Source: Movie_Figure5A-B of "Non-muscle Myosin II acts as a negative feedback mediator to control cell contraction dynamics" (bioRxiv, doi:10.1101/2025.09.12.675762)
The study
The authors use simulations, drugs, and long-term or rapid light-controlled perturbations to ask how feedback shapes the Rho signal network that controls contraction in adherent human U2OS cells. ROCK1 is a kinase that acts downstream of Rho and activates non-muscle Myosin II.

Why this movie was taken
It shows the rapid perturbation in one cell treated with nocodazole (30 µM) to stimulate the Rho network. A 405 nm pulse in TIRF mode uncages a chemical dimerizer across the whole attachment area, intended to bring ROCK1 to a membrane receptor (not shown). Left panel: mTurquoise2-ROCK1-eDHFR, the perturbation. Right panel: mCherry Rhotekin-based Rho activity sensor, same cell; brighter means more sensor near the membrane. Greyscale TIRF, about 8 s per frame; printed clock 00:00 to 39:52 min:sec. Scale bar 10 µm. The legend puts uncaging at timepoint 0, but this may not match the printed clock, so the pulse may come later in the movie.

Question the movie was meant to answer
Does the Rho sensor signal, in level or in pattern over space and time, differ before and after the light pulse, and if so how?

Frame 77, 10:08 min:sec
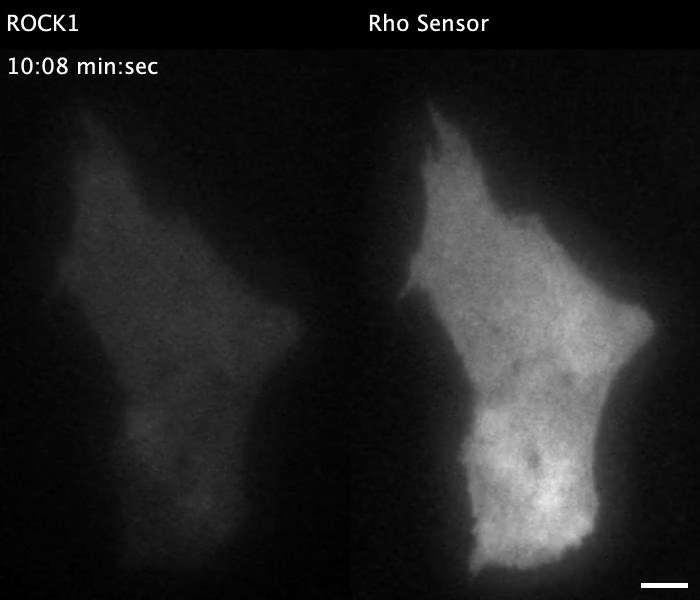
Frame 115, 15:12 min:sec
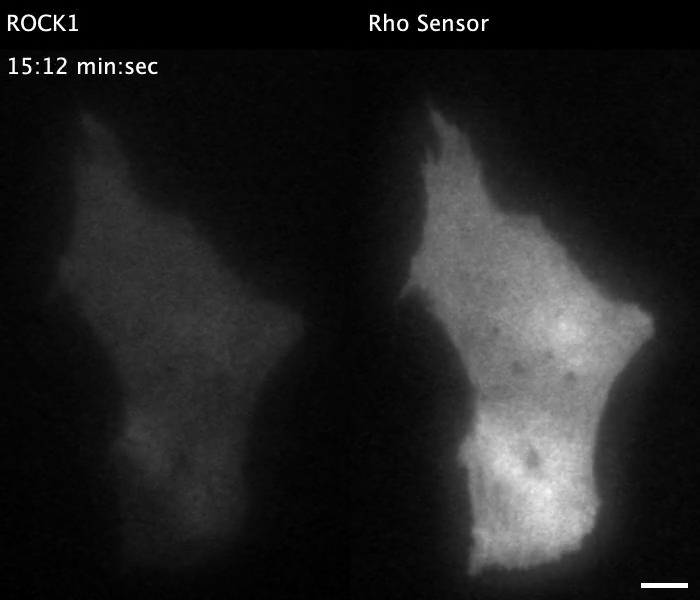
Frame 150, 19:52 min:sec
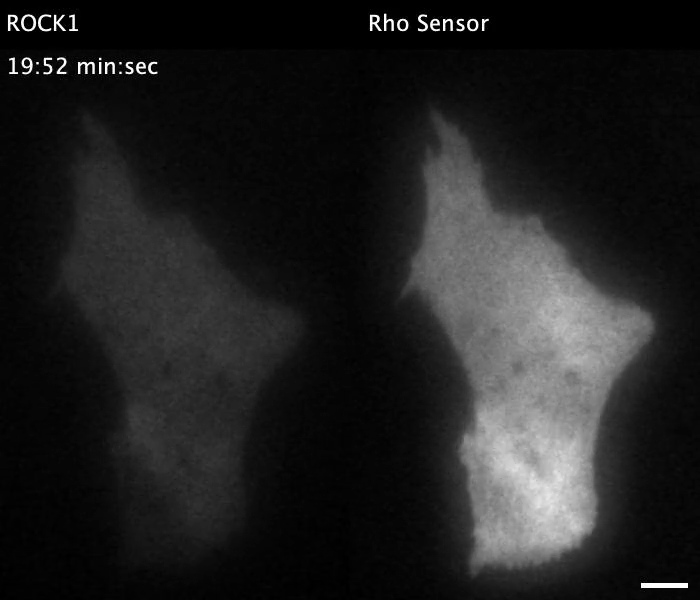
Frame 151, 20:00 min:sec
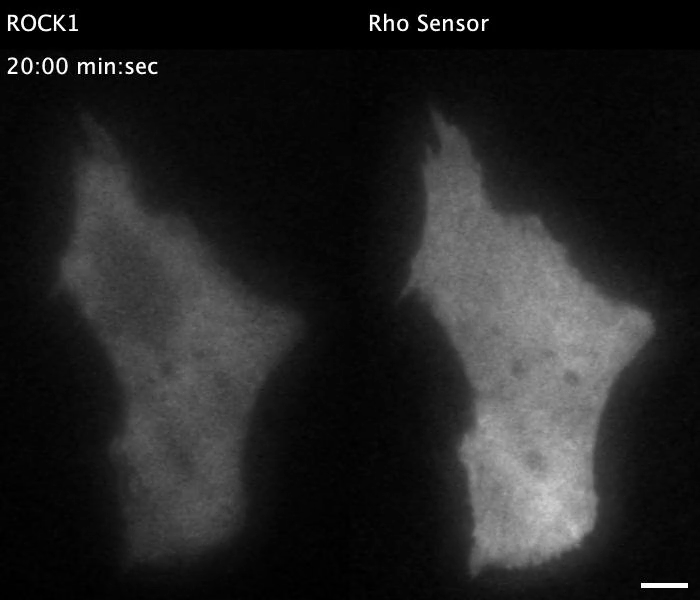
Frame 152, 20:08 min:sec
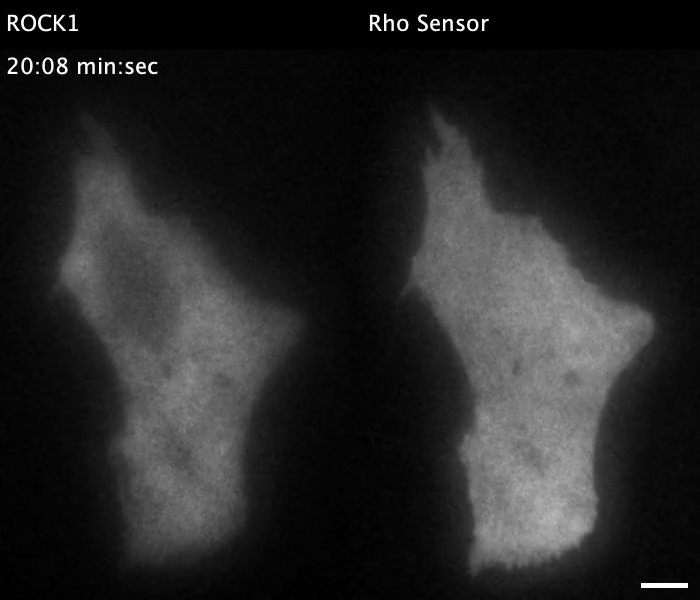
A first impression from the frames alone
The spatial relation between ROCK1 and Rho reverses sign, from overlapping to complementary. Seen: before the pulse ROCK1 brightens with Rho (frames 9, 52, 60). After tethering it first covers Rho-rich and Rho-poor membrane alike, and by about frames 238–300 the ROCK1-rich mid-cell is Rho-low while the wide half is Rho-high and ROCK1-low. Inference: once ROCK1 no longer depends on Rho-GTP for membrane binding, only its inhibitory or transport effect remains visible. The time course of the inversion could estimate the delay of the negative arm, which natural colocalization normally hides. Part of the low ROCK1 at the far wide end may be uneven excitation, since ROCK1 also fades there early.

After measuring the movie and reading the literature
Tethered ROCK1 stops following Rho and gathers mid-cell
In one filmed cell, ROCK1 rose and fell with active Rho until it was tethered to the membrane by light; the link was then lost, and over about 20 minutes ROCK1 gathered in mid-cell while the Rho map returned largely to its old shape, leaving the two partly complementary.

First, the limits. This is one cell in one movie. There is no membrane or receptor channel, no myosin in this cell, no blebbistatin or kinase-dead control, and no supplied no-dimerizer movie. The normalization that would decide the reader's claim cannot be run, and none of five other movies pairs ROCK1 tethering with Rho.

What is seen is that ROCK1 first follows Rho and then does not. Before the pulse, ROCK1 brightens where and when Rho does, with no lag at 8 s resolution (slopes +0.30 and +0.19). After it, the slopes are -0.07 and -0.05. Adding a coupling of 0.2-0.3 to the late frames would have shown, so this is not only dilution by the brighter ROCK1 signal. The remaining coupling is weakly negative, mainly on slow scales. That shared membrane movement explains the earlier coupling is also unlikely, since tethered ROCK1 would still show it.

The maps then drift apart. Whole-mask correlation falls from 0.73 to 0.15 without changing sign; away from the edge it becomes negative, but there it was already near zero or slightly negative before the pulse. The useful comparison is which map changed. Late Rho resembles pre-pulse Rho (0.91); ROCK1 resembles its first tethered map less (0.61), rising 73% in mid-cell and falling 35% at the wide right. Late ROCK1 correlates with the old Rho map no better than with the new one, so rearrangement of Rho is not required.

Why ROCK1 moves is inferred. The focus arises near a Rho pulse at frames 167-187, and wide-half texture shifts towards it, although the clearest motion comes after the focus exists. Tethered ROCK1 comes to match Myosin IIa in 1 of 3 other tethering movies; the other two change little. Carriage by contractile flow is about even odds. Receptor clustering or folding remains open.

Local inhibition is neither shown nor excluded. For it are the Rho drop, the slow negative coupling and a 5-7% lower late mid-cell Rho. Against it, net Rho change does not follow ROCK1 gain (-0.08), recovery against ROCK1 loss is only -0.20 after controlling for the drop, and mid-cell was already quiet beforehand. The inversion cannot time the negative arm, and the immediate drop may include sensor displacement.

The paper shows part of this: Fig 5A-C plots the ROCK1 focus and the opposite trends in one box, and Fig 3G-I gives a centripetal-flow model for chronic active ROCK1. The nearest opened paper, PMC13646499, reports ROCK1 following Rho zones and tethered ROCK1 starting myosin flows. What remains new is narrow: loss of that following on tethering, and movement of the kinase against a largely preserved Rho map, in one cell.

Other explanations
A. Local inhibition of Rho by accumulated ROCK1/myosin (the reader's and the paper's model). For: block-mean Rho drop -10.6%, up to -27%; negative slow coupling after the pulse, mid-cell slope -0.30, r=-0.26 at f159-229; mid-cell late Rho about 5-7% below its quiet pre-pulse level; ROCK1 loss vs Rho recovery r=-0.44. Against: net Rho change vs ROCK1 gain r=-0.08 (-0.17 against the whole pre-period); -0.20 after controlling for the drop; mid-cell already quiet before the pulse (Rho CV 0.034 vs 0.027 late) and CV change vs ROCK1 gain r=0.02 (-0.33 if the active f1-75 is the reference); mid-cell slope is +0.04 at f230-300. Contributes: 0.4; main cause of the map: 0.25.
B. Sensor displacement, ROCK1 competing with Rhotekin for Rho-GTP. For: drop within 1-2 frames, largest where Rho was highest (r=-0.77, partly regression to the mean). Against: a mid-cell Rho pulse still rises as ROCK1 increases (f168-190). 0.3 for the drop, 0.1 for the late map; untested, as light-alone controls do not address it.
C. Illumination, edge or focus. For: sign depends on erosion. Against: mid +73% and wide right -35% relative to their own first tethered level, not mirrored in Rho. 0.15 for the change; substantial for the static sign.
D. Shared membrane-to-glass movement behind the pre-pulse coupling. Against: tethered ROCK1 should still show it, but the positive slope vanishes. 0.1.
E. Receptor clustering, uptake or folding. Receptor not shown; cannot be excluded. 0.3.

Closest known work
Nearest opened: PMC13646499 (same group, keyword passages read): full-length ROCK1 follows GEF-H1/Rho zones with about 3 s delay (same as the pre-pulse coupling), and tethered ROCK1 recruits Myosin IIa and starts contractile myosin flows; overexpressed ROCK1 dampens network dynamics. Left as new: in this one cell, loss of the ROCK1-Rho coupling on tethering and slow redistribution of the tethered kinase against a largely preserved Rho map. 
Source preprint Fig 3G-I: chronic CA-ROCK1, Myosin central and Rho peripheral; here acute, and the kinase itself redistributes. 
PMC7710677 (opened, keyword passages): Rho/Myosin lags under nocodazole in U2OS; no ROCK1 tethering found. 
PMC6546806 (opened, review): myosin II advection, scaffolding and ROCK1 binding in other systems. 
PMC5362241, PMC11966648: search openings only, not opened.

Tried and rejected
Clean sign reversal of the maps: rejected; whole-mask r stays positive and interior sign depends on erosion and was already slightly negative in f101-150. My earlier wording that coupling is 'abolished, not inverted': narrowed, because the early post-pulse slope is slightly negative with an interval excluding zero. Time course as feedback delay: not supported; positive coupling is gone in the first window analysed (from f159), map decline follows ROCK1 redistribution, and no usable lag peak exists after the pulse while the same measurement finds one before. Selective pulse loss under ROCK1: CV 0.065 to 0.030 does not hold against the quiet pre-pulse window. Dilution of the coupling by brighter ROCK1: tested by injection; it halves r but would leave slopes of 0.2-0.3 visible; slopes of 0.05-0.1 would be missed. ROCK1 divided by its pre-pulse map: misleading, probably cytosol/volume signal (-0.50 right after the pulse).

